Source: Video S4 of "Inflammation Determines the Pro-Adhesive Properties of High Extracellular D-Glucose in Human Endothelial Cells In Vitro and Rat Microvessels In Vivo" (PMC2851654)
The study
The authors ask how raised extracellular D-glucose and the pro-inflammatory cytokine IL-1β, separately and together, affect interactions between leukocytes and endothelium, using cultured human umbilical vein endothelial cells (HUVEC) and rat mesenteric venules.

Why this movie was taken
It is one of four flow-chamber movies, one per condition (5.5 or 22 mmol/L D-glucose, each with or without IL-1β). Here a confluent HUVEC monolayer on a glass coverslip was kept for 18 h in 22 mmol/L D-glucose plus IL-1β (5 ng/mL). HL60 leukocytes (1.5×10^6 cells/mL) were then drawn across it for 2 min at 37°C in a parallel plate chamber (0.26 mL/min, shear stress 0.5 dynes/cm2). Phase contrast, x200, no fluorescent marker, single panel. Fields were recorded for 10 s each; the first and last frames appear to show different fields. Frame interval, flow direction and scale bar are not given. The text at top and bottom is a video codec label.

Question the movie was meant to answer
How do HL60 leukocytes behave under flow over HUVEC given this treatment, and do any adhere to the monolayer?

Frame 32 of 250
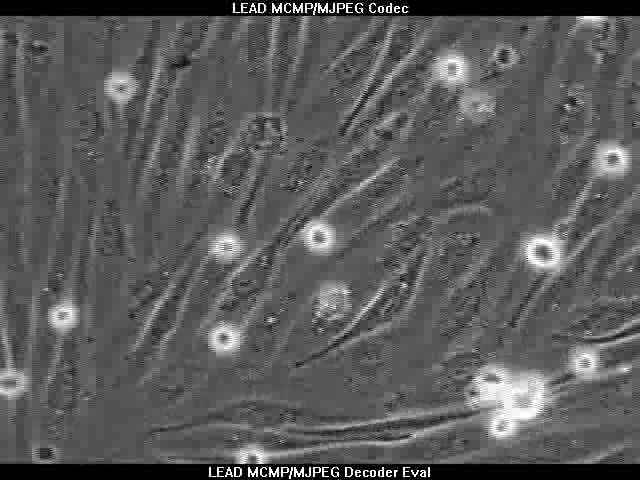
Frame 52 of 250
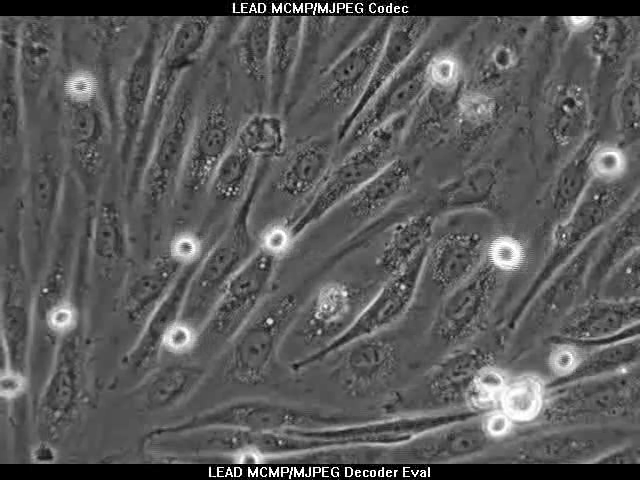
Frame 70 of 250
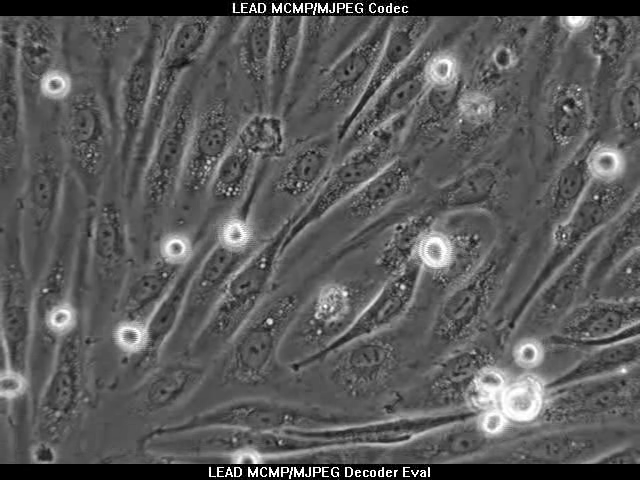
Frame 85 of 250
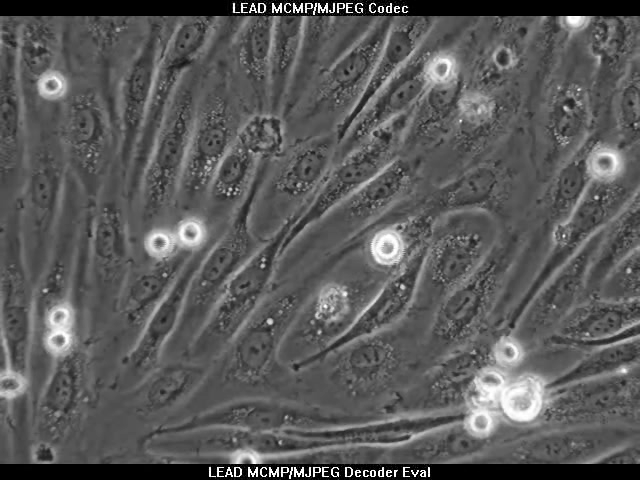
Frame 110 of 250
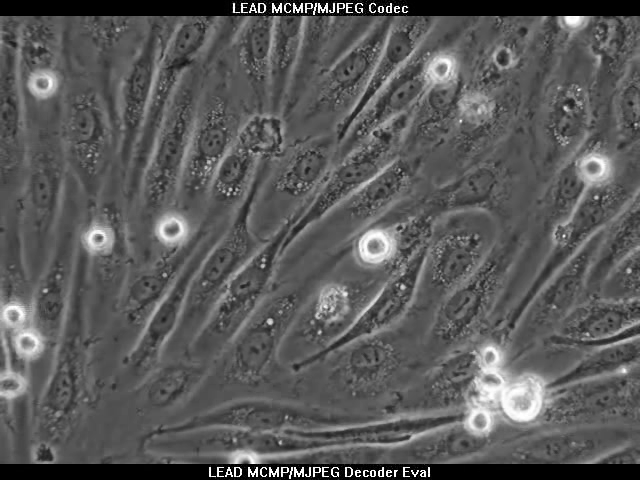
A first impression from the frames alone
The bound population drains: several rollers leave, about one slow cell enters, and no free cell is seen being captured. Seen: when the field settles, about a dozen single HL60 cells plus a cluster are already bound. By the end, the two contacting cells, the pair's follower, the larger roller and the escaping cell have left downstream. Only one new slow roller enters (about 203), already bound. The blurred newcomer (164-180) and the faster pale discs pass without stopping. The only re-capture is of a cell that was already on the wall. Known: at steady supply, roller entry and exit should roughly balance. Inference: these cells may be a stock gathered earlier in the run (during filling, settling or a pause, or before supply fell). 'Many bound, few passing' would then partly reflect perfusion history as well as endothelial receptivity, which bears directly on comparing the four movies.

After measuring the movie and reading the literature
Few free cells pass this crowded sticky field
In the single clip of the most adhesive condition, five rolling cells leave and one enters, too few to prove a trend, while almost no free cells flow past, so the clip shows cells already stuck rather than cells being caught.

What cannot be tested comes first. There is one S4 field, with no run time, no view upstream and no delivery count. The cause of what follows is therefore inferred.

What was claimed. In the high glucose plus IL-1beta clip bound cells leave, about one enters, and no free cell is caught; the reader inferred a stock of bound cells set by perfusion history.

What is there. Of ten separate interior bound cells at frame 33, five leave, and one already slow cell enters at about frame 203, leaving six. One entry or fewer in six events has p=0.109 under balance: a true count of one field, not a shown trend. The only free near-wall cell crosses at about 32 px/frame without stopping, so captures are 0 of 1.

Controls. The same tracker finds 51, 55, 15 and 1 mid-field crossings in S1, S2, S3 and S4, or 26, 21, 6.7 and 0.5 per 100 frames. Moving objects per frame are 7.1, 8.0, 2.8 and 0.58. The longest gaps without a passing object are 8-12, 7-8, 18-24 and 72-132 frames. Two S3 cells visibly brake from about 25 px/frame to rolling or near standstill, so capture can be seen when cells arrive. The proposed refutation, equal flux in all movies, fails. The lack of captures in S4 says nothing about receptivity.

Explanation. Low arrivals explain the missing captures. They do not by themselves explain the imbalance, because evenly spread rollers would keep entering after supply stopped. A local clump, reached after a pan of about 1,090 px, or chance, is enough. Why arrivals are low is open. A lull fits the scarcity of all moving objects; upstream capture fits the order S1/S2 > S3 > S4. Against an ending supply, the passing objects in S4 come after the first 72 frames. Flow was running at a speed like that in S1. Against treating S4 as typical, Figure 4 shows another field of this condition with about 25 bound cells and several passing blurred cells.

Effect on the paper. It reports adhesion only, with no delivery count in the passages read. S4 has the most bound and fewest passing cells, so unequal delivery would normally work against the paper's conclusion; only an earlier surge or pause would reverse that.

Known work. PMC5663538 already notes that adhesion upstream changes what a field shows. What remains is a modest caution about one clip.

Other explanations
Perfusion history explains the draining (first reader): about 0.2. Low local supply is seen, but an even stock of rollers would enter as fast as it leaves, and the later rise in passing cells does not fit a supply that is simply ending.
Chance: p=0.109; not excluded.
Upstream capture: fits the order of movies. A rough inventory (inferred, assuming about 0.55 um/px and a 10 mm lane) gives about 6.5 near-wall arrivals per second in S1 against room for about 240 bound cells at the paper's 100 per mm2, so capture could remove arrivals for about 40 s but not 2 min. Run time is unknown, so open.
Flow stopped or slowed: rejected; free and released cells move at 20-32 px/frame, against an S1 median of 30.5.
Ordinary lull of the kind seen in the other movies: not supported within these clips, since their longest gaps are 7-25 frames at most thresholds (30 in one S3 strip) against 72-132 in S4. Longer lulls could exist outside them.
Detection failure in S4: unlikely; its noise is lowest (0.48 against 0.61-0.96) and few faint discs are seen by eye.
Adhesion differs only because delivery differs: not supported; S4 holds more bound cells with fewer passing, the opposite direction unless supply was higher earlier.

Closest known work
PMC5663538 (opened) is the nearest: flow adhesion chromatography including HL-60 on selectins, with cells given as a pulse. Its authors state that firm adhesion upstream of the field can lower the rolling measured in view. Same: what one field shows depends on delivery and upstream adhesion. Different: purified selectins and a controlled pulse. Left as new: only the counts for these four published clips.
PMC2851654 (opened): the source; adhesion only.
PMC6008471 (opened, passages): considers cell depletion as a confounder and rules it out by counting.
PMC10164934 (not opened; listed): HL60 rolling on P-selectin.
A 1990s cell-flux analysis for these chambers is recalled only; a title search did not return it.

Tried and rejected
Splices inside the settled field: none. Drift after settling: negligible by about frame 36. First roller tracking failed through a coordinate offset, redone in a check, where some tracks (B, C, D) break and were completed from checks. A check returned no output, redone as a check. A check's S4 list is largely roller residue and codec noise, so only its direction is used. Other S4 hits in a check are fast stretches of rollers and the escape of C, not free arrivals; the strip counts in a check also include such cells, so S4 arrivals are if anything overcounted. The idea that S4 merely caught a lull of ordinary length failed in a check.

